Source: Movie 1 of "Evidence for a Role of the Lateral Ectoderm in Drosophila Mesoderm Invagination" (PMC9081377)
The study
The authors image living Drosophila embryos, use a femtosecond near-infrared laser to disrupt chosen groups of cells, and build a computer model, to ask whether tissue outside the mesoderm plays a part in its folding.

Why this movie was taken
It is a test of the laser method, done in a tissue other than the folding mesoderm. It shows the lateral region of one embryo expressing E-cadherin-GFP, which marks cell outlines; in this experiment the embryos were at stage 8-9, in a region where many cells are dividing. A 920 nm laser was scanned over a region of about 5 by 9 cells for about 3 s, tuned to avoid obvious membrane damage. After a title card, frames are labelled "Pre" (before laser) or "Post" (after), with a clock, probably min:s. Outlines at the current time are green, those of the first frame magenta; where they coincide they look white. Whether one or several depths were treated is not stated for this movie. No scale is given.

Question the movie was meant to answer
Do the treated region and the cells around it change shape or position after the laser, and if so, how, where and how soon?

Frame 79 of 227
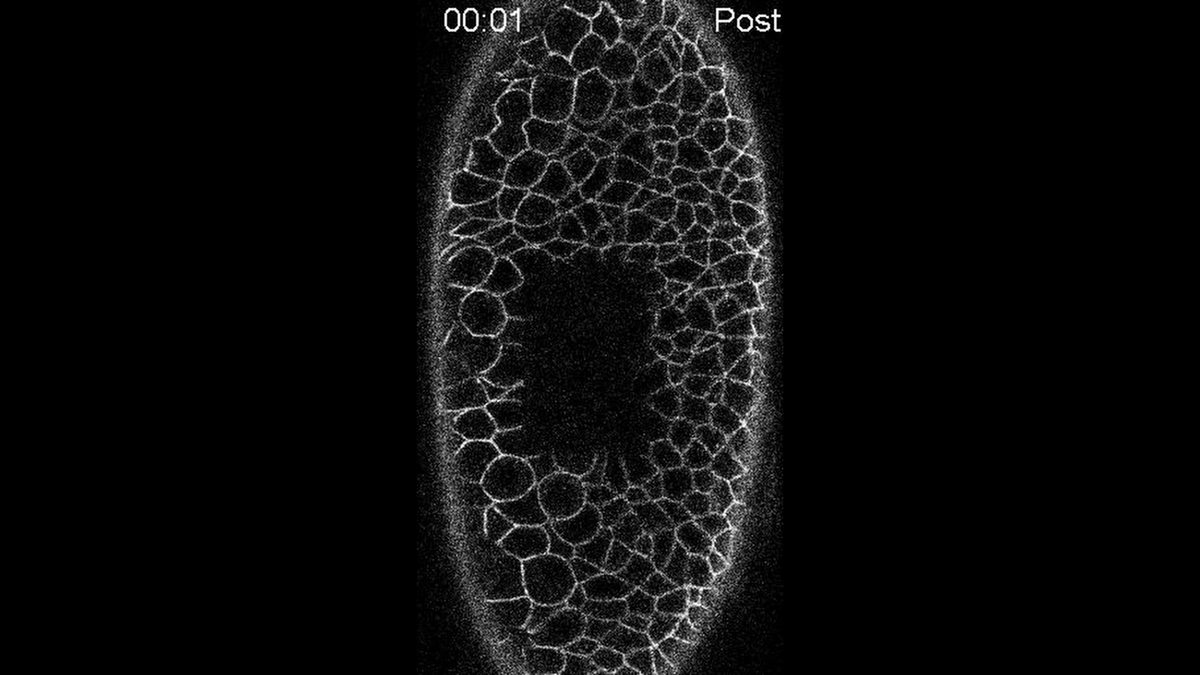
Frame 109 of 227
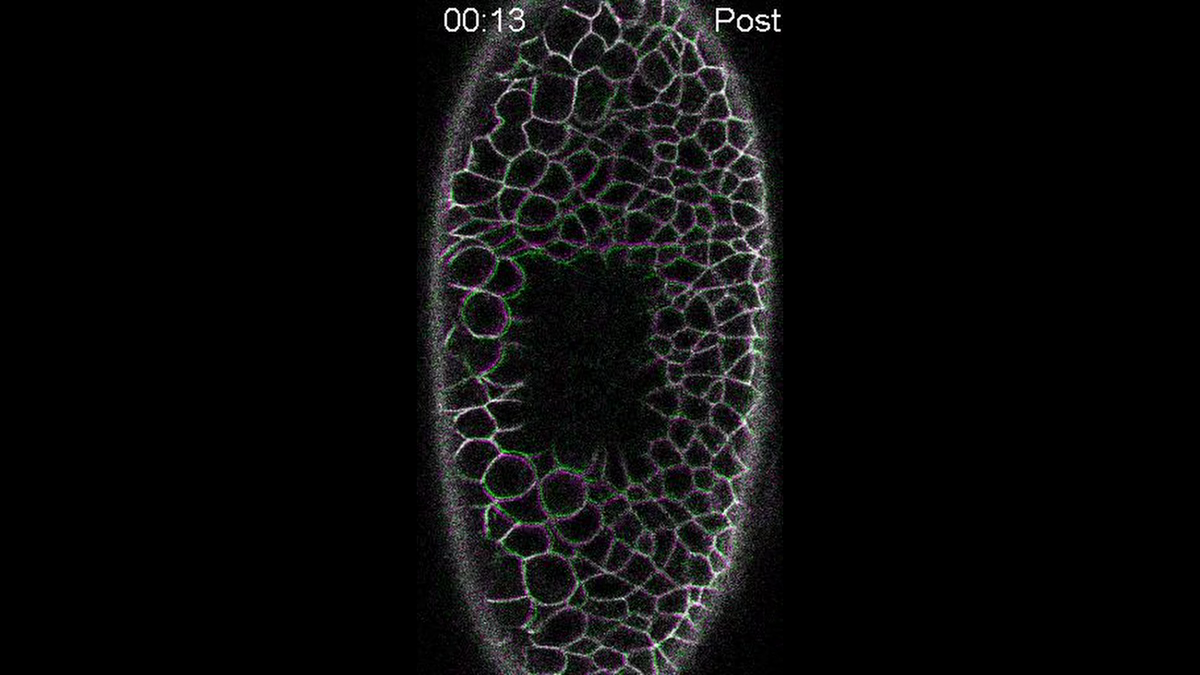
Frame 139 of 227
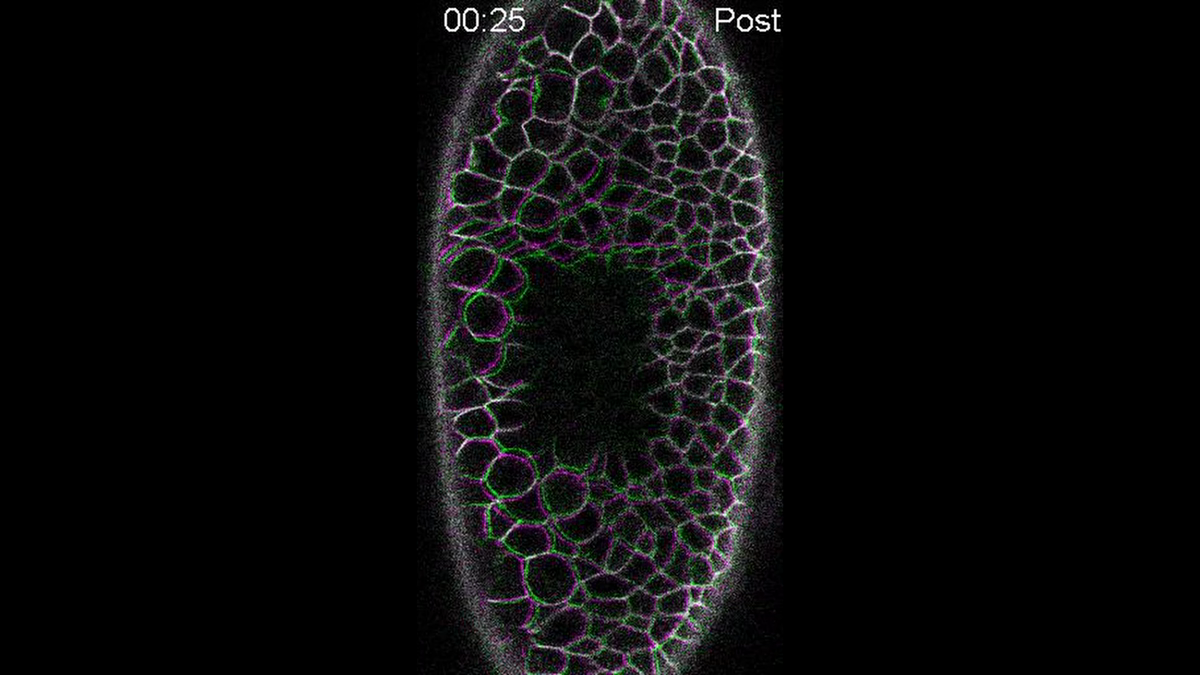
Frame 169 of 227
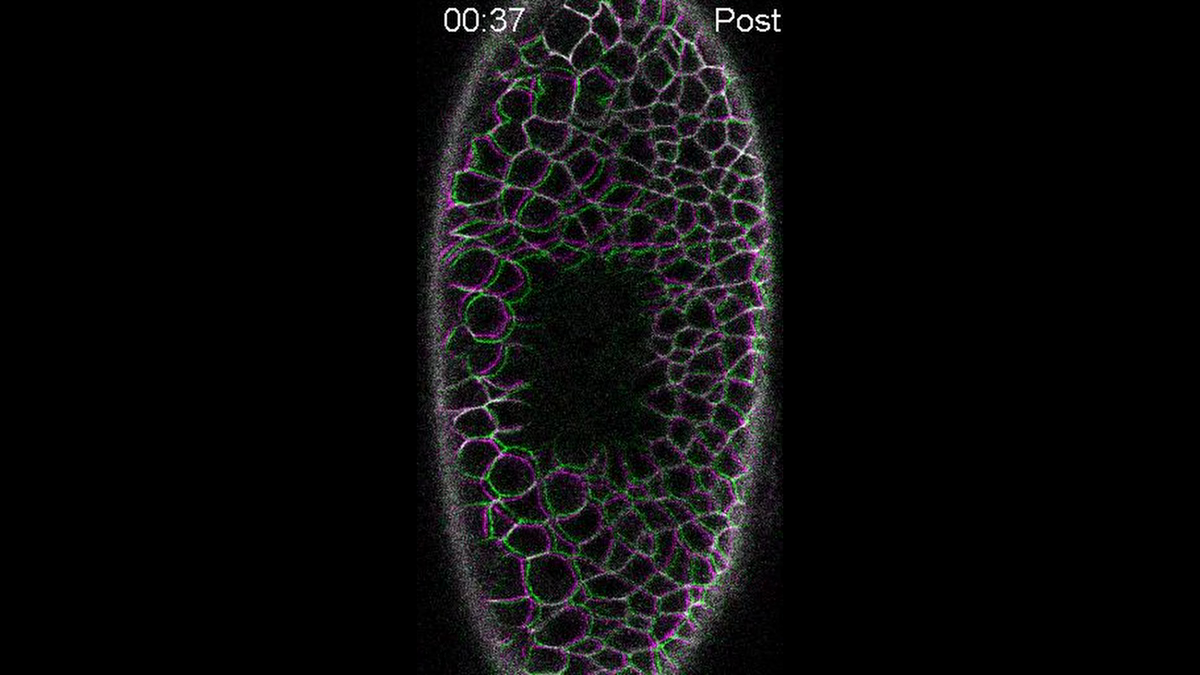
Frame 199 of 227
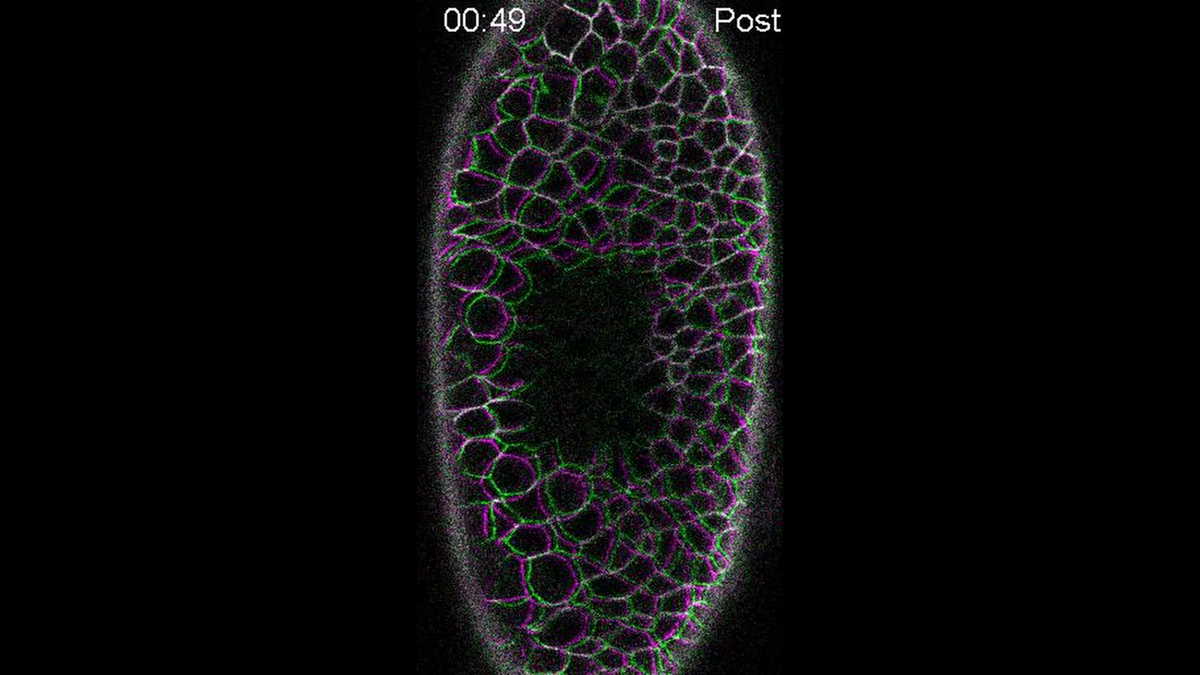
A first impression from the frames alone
Closure is balanced along the long axis but one-sided and weaker across the flanks. Rows above and below advance about equally. Across the flanks mainly the rounded-cell side moves in, and the small cells directly opposite stay nearly coincident with their reference at first. If round cells alone made the push, equal closure from above, where few cells are clearly round, would not be expected. Directional stress, a stiffer or better anchored small-cell side, the block's elongated shape and the background slide are all possible causes.

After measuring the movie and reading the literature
Side-wide closing bias is mostly tissue drift
After the laser, the treated block of fly embryo cells shrinks by a similar fraction along and across the embryo, and the apparent lead of one whole flank disappears on average once the tissue's sideways slide is subtracted, although the part of that flank holding the clearest round cells still leads and the rest of it lags.

Missing tests first: square or rotated blocks, embryos without mitosis and a second stage 8-9 movie are unavailable, so no cause is tested. All Movie 1 numbers come from one embryo.

The reader saw a laser-treated block of dividing ectoderm close about equally from above and below, but across the flanks mainly from the rounded-cell side. The raw pattern is real: about 10 s after the first post-laser image, left 2.4, right 0.8, top 3.2, bottom 2.7 px, with left ahead in 14 of 14 rows once the laser gap is included.

Two features mislead. The magenta reference is taken after the laser, when 4.1, 1.8, 4.5 and 4.6 px of closure had already happened. And the sheet was already sliding right at 0.12-0.16 px/s beside the block, which adds to closure on the left and subtracts on the right. Subtracting each point's earlier rate cuts the left-right difference from 4.35 to 0.04 px, with left ahead in 5 of 14 rows; subtracting simultaneous distant motion gives -0.22 px and 6 of 14. All 14 right-hand patches then close.

This does not make the closure symmetric. The mean of zero combines an upper half where the left leads by 2.1-2.3 px and a lower half where it lags by 2.2-2.5 px. The difference lies mostly in the left flank, whose upper part borders two cells the paper marks as rounded. A local push by rounding cells is therefore alive, though closure did not follow area or roundness across 40 neighbours, and the small cells above close nearly as much as the larger ones below. The slide is neither uniform nor steady, and a left bias remains two cells out under one correction.

The weaker flank closure is largely the block's shorter width: shrinkage is 6.8% in width and 7.5% in height, a difference whose interval spans zero. In Movie 2 the older embryo closes on all sides, more in width (2.4 against 0.9%); its left lead disappears on one correction and persists in 13 of 15 rows on the other. The younger embryo does not shrink early. Directional stress stays open.

The paper reports this embryo's inward recoil and draws arrows on all four sides, but quantifies width only, in other embryos. The nearest later work proposes that dividing ectoderm compresses its neighbours. The whole-flank lead is best treated as drift and reference artefact; the upper-left residue is an unreplicated lead.

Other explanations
1. Rounded cells add a LOCAL push at the upper left (about 35%, compatible with the drift account of the side mean). For: after correction upper left moves 5.8-7.0 px against lower left 1.9-2.9, while the right differs little (3.7-4.7 vs 4.4-5.1), so it is not simple rotation; the paper arrows two round cells by the upper left, visible; per-cell median L 5.3 (n=6) vs R 3.0 (n=14). Against: in 40 neighbours closure does not follow area (rho 0.18, p 0.27) or circularity (rho -0.08, p 0.60); top cells (median 29 um2) close 6.5, bottom cells (44 um2) 7.5. Only one flank, two round cells.
2. Stiffer or anchored small-cell side (about 10%). Against: relative to its prior outward slide, the right closes in 14/14 patches. Stiffness was not measured.
3. Block shape alone. For: similar fractions. Against: similar block in Movie 2 closes more in width (2.4 vs 0.9%); a soft hole under equal stress should move most at its long sides (textbook reasoning, not simulated).
4. Curvature: a few per cent by geometry, too small (inference); differing apical-basal depth in one plane not excluded.
5. Directional stress: see novel case.

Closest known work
Nearest: PMC9081377 (source, opened): same embryo and four-sided closure. Left over: the numbers per side, the drift correction, the lost gap and the upper/lower split.
PMC11165716 (opened, passages): same tissue at its first post-gastrulation divisions; neighbouring divisions compress cells and reorient division; they favour dividing dorsal ectoderm compressing lateral ectoderm across the embryo. Uses cell shape and cuts, no shrinking multi-cell block.
PMC12951602 (opened, passages): ectoderm divisions lower junctional tension and push on the mesectoderm boundary; single-junction cuts.
PMC6302072, PMC4636290, PMC5951850: abstracts only.

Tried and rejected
Overlay colours as a measure: reference is post-laser, omits first closure. First matching overlapped the dark block; replaced by windows wholly outside. Averaging each flank only: it hid the upper/lower split, so halves are reported. Images beyond about 40: matches reach the search limit, not used. Cell-size correlation: null, outlines not checked by eye. Laser gap assumed 4 s; 3-7 s changes the L-R mean from +0.3 to -0.8 px. Not possible here: string mutants, square or rotated blocks, replicate embryos.

